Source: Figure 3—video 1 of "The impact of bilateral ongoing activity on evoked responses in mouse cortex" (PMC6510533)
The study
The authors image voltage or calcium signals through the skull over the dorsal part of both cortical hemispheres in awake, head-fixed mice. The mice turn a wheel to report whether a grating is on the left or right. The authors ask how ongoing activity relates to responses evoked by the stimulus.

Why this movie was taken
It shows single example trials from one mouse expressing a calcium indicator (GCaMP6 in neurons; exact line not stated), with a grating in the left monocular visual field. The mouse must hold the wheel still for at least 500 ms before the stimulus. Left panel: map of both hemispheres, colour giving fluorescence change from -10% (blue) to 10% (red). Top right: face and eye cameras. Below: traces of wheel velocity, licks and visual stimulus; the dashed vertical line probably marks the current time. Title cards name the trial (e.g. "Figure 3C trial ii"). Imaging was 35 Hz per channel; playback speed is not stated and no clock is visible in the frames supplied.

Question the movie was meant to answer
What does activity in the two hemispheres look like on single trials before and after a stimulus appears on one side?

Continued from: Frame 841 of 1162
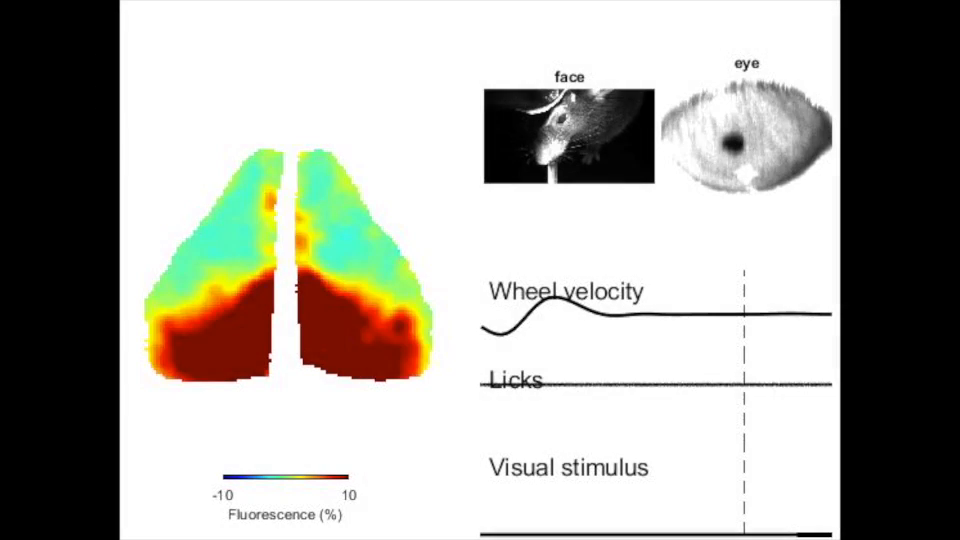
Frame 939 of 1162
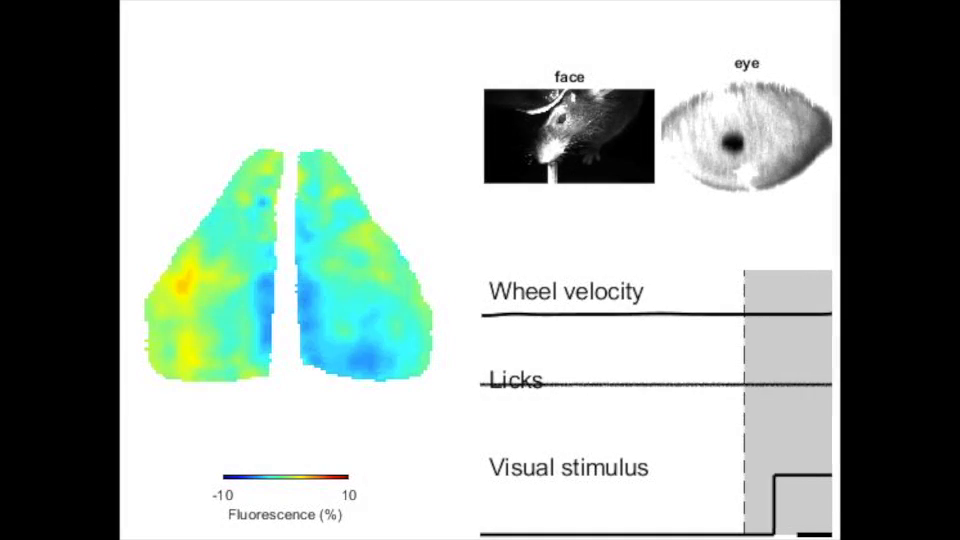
The posterior burst has ended before the grating, and the visual cortex due to receive it is now in a trough. Left lateral visual cortex falls first while both retrosplenial areas and right visual cortex stay high, leading the right by roughly one map (30-40 ms), so the left hemisphere leads the decline as it seemed to lead the rise. Left visual and both retrosplenial areas then drop well below reference. Retrosplenial cortex goes from the top of the scale to about -5% or lower within two maps (about 60 ms), whereas even a fast GCaMP6f line takes about 140 ms to fall by half (PMC4177405). Firing probably stops widely, but the displayed signal is probably also filtered or sharpened in time, so the depth of the dip cannot be read as silence.

Frontal patches strengthen as the burst wanes, more on the right, then fade with no more than a tiny wheel deflection. Retrosplenial cortex rebounds slightly and then dips again bilaterally, so the posterior network is waxing and waning several times a second. Right visual cortex ends broadly low, while left lateral cortex is slightly raised; the face and paw have begun small movements although the wheel is still. The stimulus step is still about 85 ms ahead, so this asymmetry is ongoing activity. A response on the right would start from a lower level than in trial ii.

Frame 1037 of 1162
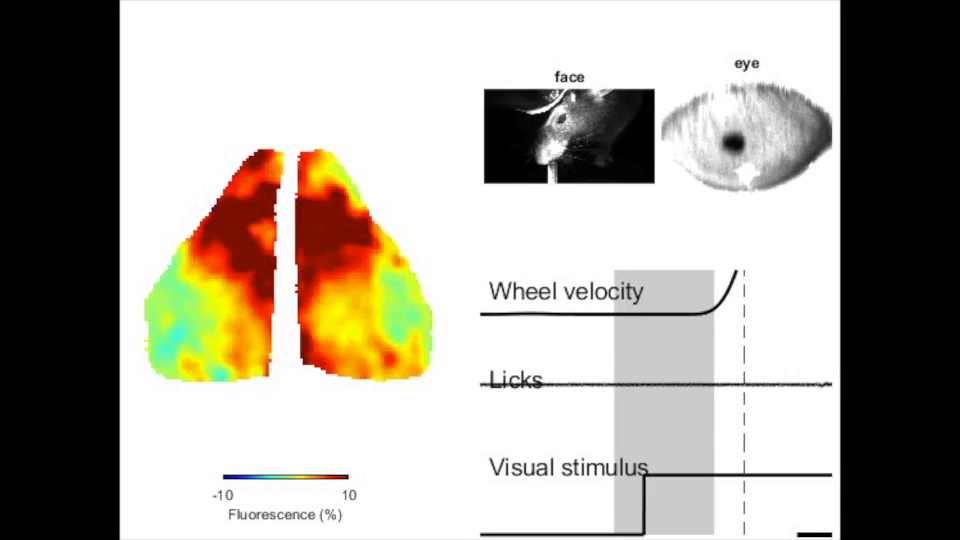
The cortex's ongoing activity again runs through the grating's arrival, but this time a stronger candidate visual response stands out. Left visual cortex is already rising before onset and is strongly active just after it, on the wrong side and too early to be evoked. Retrosplenial cortex then swings from low to saturated bilaterally within two maps of onset. Right visual cortex starts to rise within 30-60 ms, too early for most of that rise to be evoked, and fills in by about 110 ms. A right posterior focus, probably including primary visual cortex, is still at about 7% some 200-230 ms after onset, when its mirror site on the left is near 2%. Contralateral persistence after onset supports an evoked response added to the wave, although the left hemisphere's tendency to lead could leave the right active last anyway.

The wheel starts to move about 0.17-0.2 s after onset. Right visual activity then wanes, and small frontal patches merge into a saturating bilateral frontal-motor surge that extends back along the midline, much as in trial ii. Here most of the surge follows wheel onset by 60-90 ms, which weakens my earlier preparation reading; GCaMP6 lag still permits earlier spiking, and limb feedback may contribute as the paw moves. Licks remain flat.

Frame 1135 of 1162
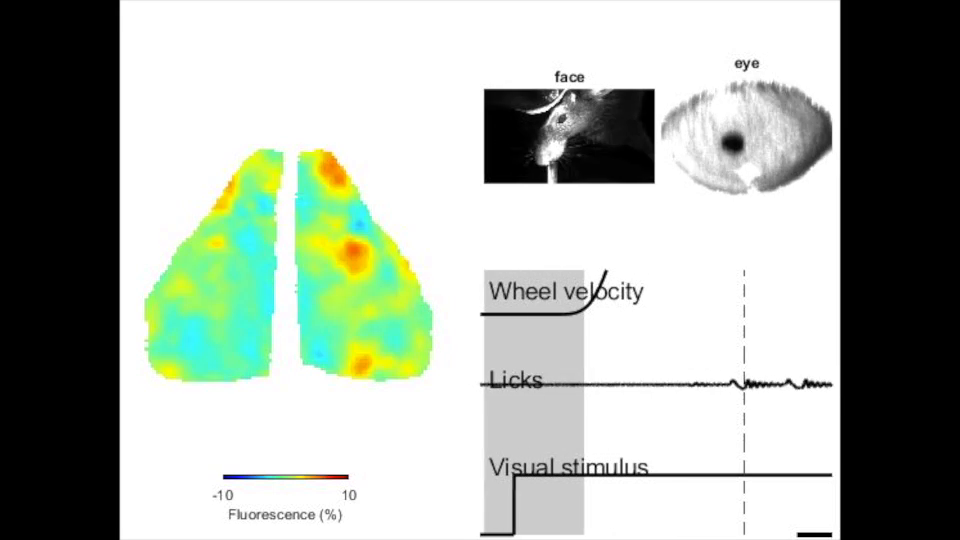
The movement surge peaks in frontal and motor cortex of both hemispheres, then becomes strongly right-sided before collapsing. Retrosplenial activity drops out early and the left side shrinks, while right motor cortex stays saturated, then falls to near reference within about two maps (60 ms) as left frontal cortex dips below it. Many neurons probably stop together, but the fall is again faster than GCaMP6 should decay, so temporal filtering of the signal probably sharpens it. Right persistence revives the idea of lateralised drive, perhaps to the left forelimb, which I had weakened after trial ii. The wheel trace leaves its plot, but the face camera shows both forelimbs swinging throughout, and still moving after the collapse, so the surge does not simply last as long as the movement.

Right posterior visual cortex strengthens again during the surge, peaking at about 9% some 0.55-0.6 s after onset at the same spot that stayed active soon after the grating, and it outlasts the surge while a smaller left focus fades. With the stimulus still on, this supports a renewed contralateral response, possibly because the grating moves with the wheel, although ongoing activity remains possible.

Clear licking starts only after the collapse, with just small right-sided patches left, so it probably did not drive the surge.

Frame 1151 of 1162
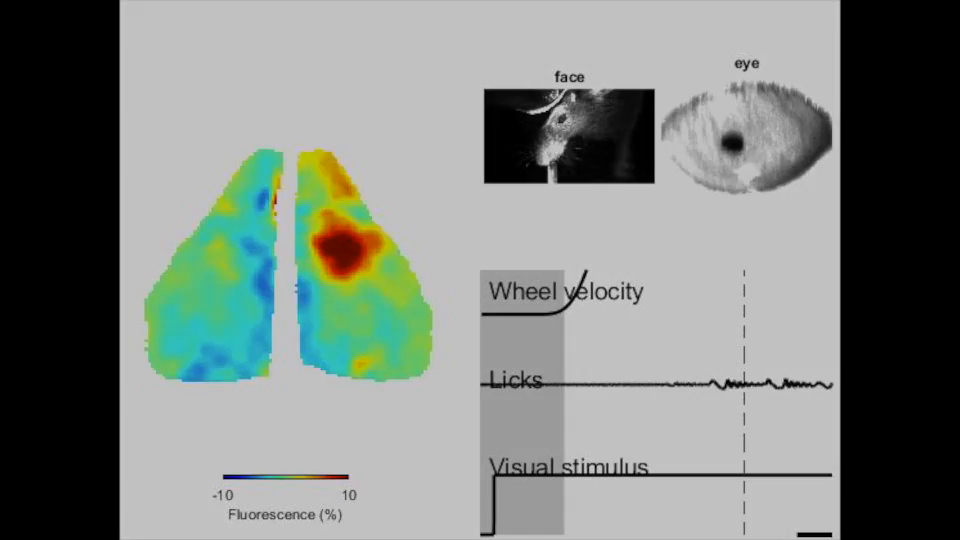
A compact focus in right central cortex fires up as licking begins, so the collapse of the movement surge was not the end of sensorimotor activity. One of the small leftover patches strengthens, spreads toward the midline and saturates the scale, with only a faint patch at the mirror site on the left. The face camera shows the forelimbs still moving, one reaching back and then down as the focus grows. Place, one-sidedness and this movement together suggest forelimb motor or somatosensory cortex driven mainly by the left limb, through a command or touch feedback, though the view does not show which limb matters. Licking alone would be expected to engage both sides, and farther forward, although a raised right frontal strip may take part.

Retrosplenial cortex sinks on both sides, and the rear of left visual cortex falls. The right posterior visual focus fades although the stimulus trace stays high, weakening my reading of a sustained contralateral response; the grating may also have moved away from that part of the visual field with the wheel. The thin hot strip at the left midline edge probably reflects brain motion. The final dimming is an edit, so how this focus ends goes unseen.

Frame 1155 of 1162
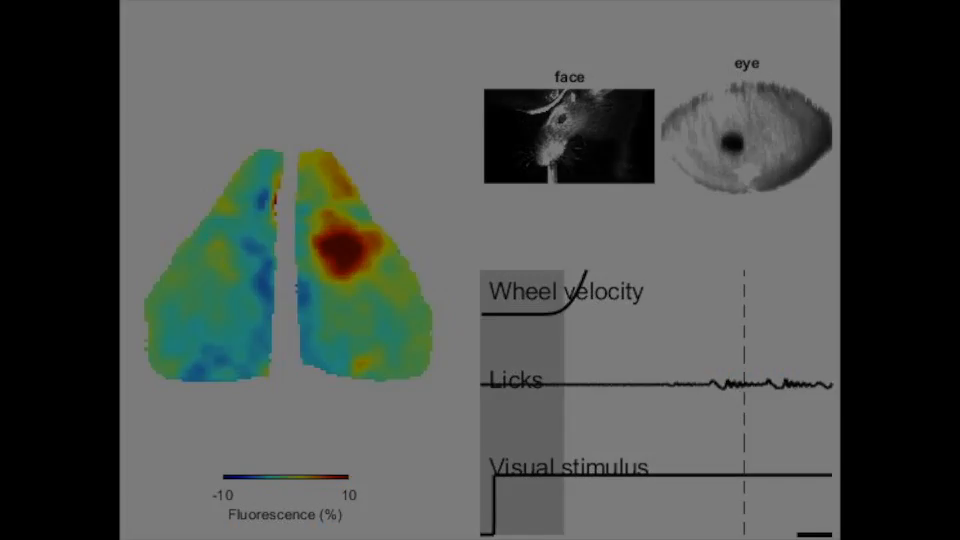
The cortex shows no new activity here: the whole picture dims as the movie fades out, while the GCaMP6 pattern, pupil, face and traces stay fixed. These frames lie within one recorded map, about 29 ms, so the apparent persistence of the right central focus does not show that its neurons keep firing, and the dimming is not a calcium decline.

At this point in trial iii, probable forelimb sensorimotor cortex is strongly active on the right, retrosplenial cortex is low on both sides, and licking is under way with more already drawn ahead, while the forelimbs have just been moving. One map cannot tell whether the focus follows the licks, the limb movement, or neither. Across both trials, the most repeatable event is the bilateral frontal-motor surge around wheel turning. The grating's right-sided response remains harder to separate from ongoing activity, which differed greatly between the two trials before the stimulus.

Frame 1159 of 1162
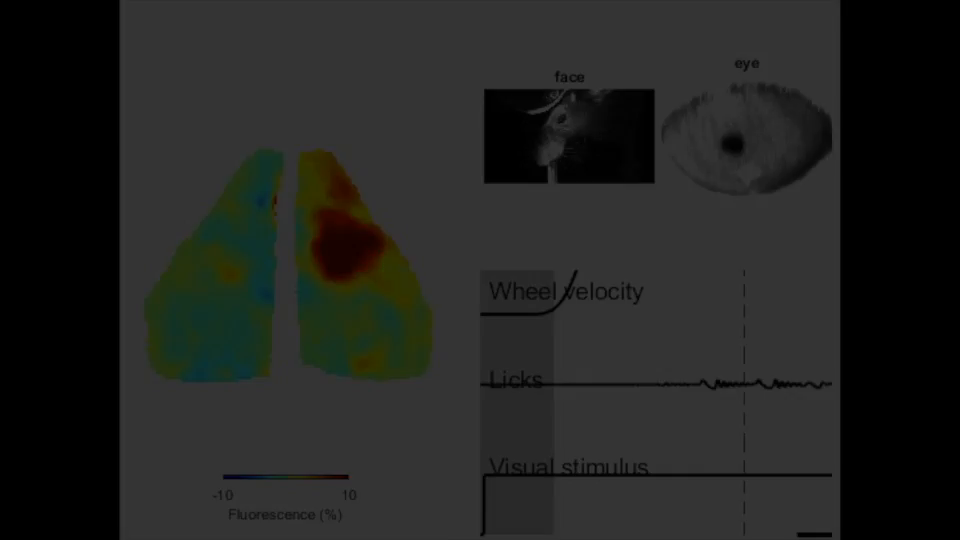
The focus in right central cortex is still growing as the movie ends. It spreads forward and saturates over about twice the area in one map step, while the right frontal strip strengthens, so more sensorimotor neurons are being recruited. The traces advance slightly with this step, and the map then holds as the picture fades.

A small left central patch also strengthens a little near the mirror position, which hints at callosal or shared drive, but it stays far weaker. The strong right bias still suggests left forelimb command or touch feedback, probably with frontal motor areas taking part. The dashed line sits between lick bouts, so licking may contribute, but this step alone cannot link them.

Retrosplenial cortex recovers toward reference on both sides, again moving together, and the rear of left visual cortex partly recovers. The right posterior visual patch remains small and only mildly raised, so it adds little evidence for a sustained response to the grating.

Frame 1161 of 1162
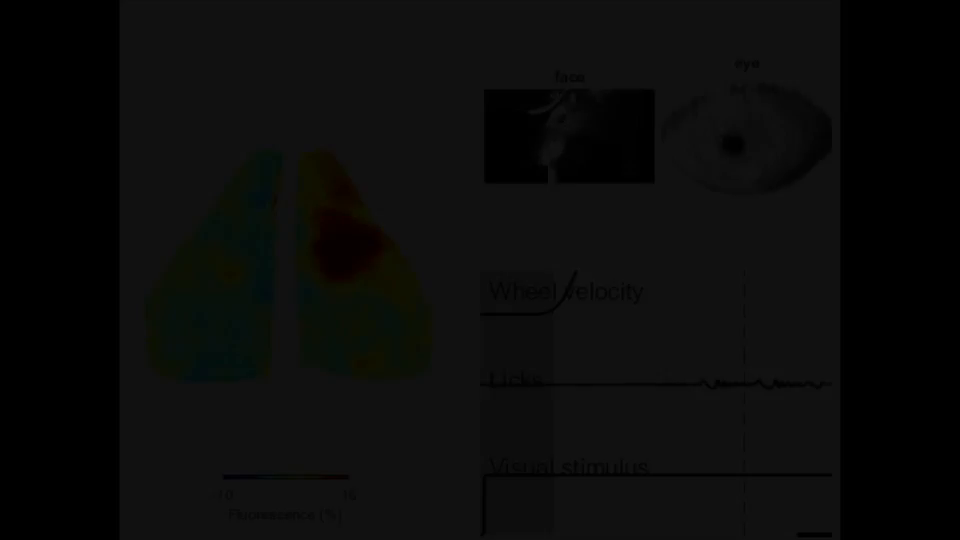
The cortex shows no new activity in these last frames. The right central focus, the right frontal strip and the faint left central patch keep their places and extents, and the lick and stimulus traces do not advance, so the movie is holding its final map while it fades. The dimming is not falling calcium, and the held picture cannot show that these neurons keep firing.

The record thus stops with probable left-forelimb sensorimotor cortex still strongly active on the right, between bouts of licking, and with no peak or decline shown. Forelimb command, touch feedback and a contribution from licking all remain possible, because the limbs and tongue were active within the same few tenths of a second. Right posterior visual cortex keeps only a small, mildly raised patch although the grating is still on, so these frames add nothing for or against a sustained visual response.

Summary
The dorsal cortex of this mouse stays active while the animal waits, and that activity is largely shared between hemispheres. The maps advance in steps that, at 35 Hz, are about 29 ms each; my notes start at frame 439, after trial i.

- Trial i (51-381, before my notes): A moderate bilateral frontal surge precedes the grating without a turn (165-201). A compact right posterior visual focus then rises, peaking about 0.17 s after onset (209-255), while the left stays low. Later the left visual cortex bursts alone, followed by retrosplenial cortex on both sides (329-367).
- Trial ii (439-776): Retrosplenial cortex starts low on both sides. Mirror-placed foci, probably visual, fire by 545, about 0.1 s before the grating. This activity runs through onset (575), leaving right posterior visual cortex briefly stronger. A bilateral frontal-motor surge accompanies wheel turning (739), after the face has begun to move, and spreads to retrosplenial cortex (769).
- Trial iii (from 827): Posterior cortex starts raised on both sides, bursts (837-841), then falls into a trough before the grating (939). After onset (961) a right posterior focus outlasts the left; by 1037 the wheel is accelerating and the frontal-motor surge has recurred. By 1135 that surge has become right-sided and collapsed. A right central focus, probably sensorimotor, then grows during limb movement and licking (1151-1161).

Callosal or shared subcortical input could explain the symmetry. Movement commands, limb feedback and arousal could all feed the surge. Several falls, such as retrosplenial cortex at 857-871, outpace GCaMP6 decay (half-decay at least 140 ms, PMC4177405), so the signal is probably temporally filtered and the troughs need not mean silence.

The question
On these single trials, both hemispheres show large, mostly mirrored fluctuations before the grating (545, 837-841), and these differ greatly between trials. They continue across onset. The right-sided visual response is clearest in trial i, where the background is quiet. Trial iii has a focus at the same spot 0.2 s after onset, riding on a bilateral wave, and again about 0.55 s after. Trial ii has only a weaker, more lateral band that could be the tail of the ongoing wave. The clearest later event is the frontal-motor surge with turning (739, 1037), as known in similar tasks (PMC8324299). It is not specific to turning: a weaker one precedes the grating in trial i.

A companion movie of ongoing activity, apparently from the same mouse and with no stimulus trace, gives a useful comparison (Figure 1 video 1). It shows bilateral posterior bursts, frontal surges with almost no wheel movement, and once a right-dominant focus near the trial i site. Place and side alone therefore cannot prove an evoked response on one trial. The movie answers the descriptive question clearly for ongoing and movement-related activity, but only partly for the evoked response; three trials and a clipped scale prevent separating the components.

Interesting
1. The left hemisphere tends to lead bilateral posterior events. In trial iii it leads the rise and the fall by roughly one to two maps, and in trial i it fires before the medial areas; the foci at 545 peak almost together. This could reflect callosal transfer or a wave reaching the left first; unequal strength could mimic it. Confidence: low to moderate. Test: measure lags over many events and mice, then silence one visual cortex or the callosum.

2. The mouse turns much sooner after onset in trial iii than in trial ii. The wheel moves about 0.2 s after onset in trial iii and about 0.6 s in trial ii; in trial i no turn comes within 0.7 s. Cortical state, arousal, contrast or chance could explain it. Confidence: high for the difference, very low for the cause. Test: regress reaction time on pre-stimulus activity at fixed contrast, controlling for pupil size and facial movement.

3. A right central focus grows after the bilateral surge collapses (1151-1161). The face camera shows the forelimbs moving then, so it may be left forelimb command or touch feedback; licking may contribute. Confidence: moderate that it is sensorimotor, low on cause. Test: align maps to tracked paw and lick events, and map the limb areas.

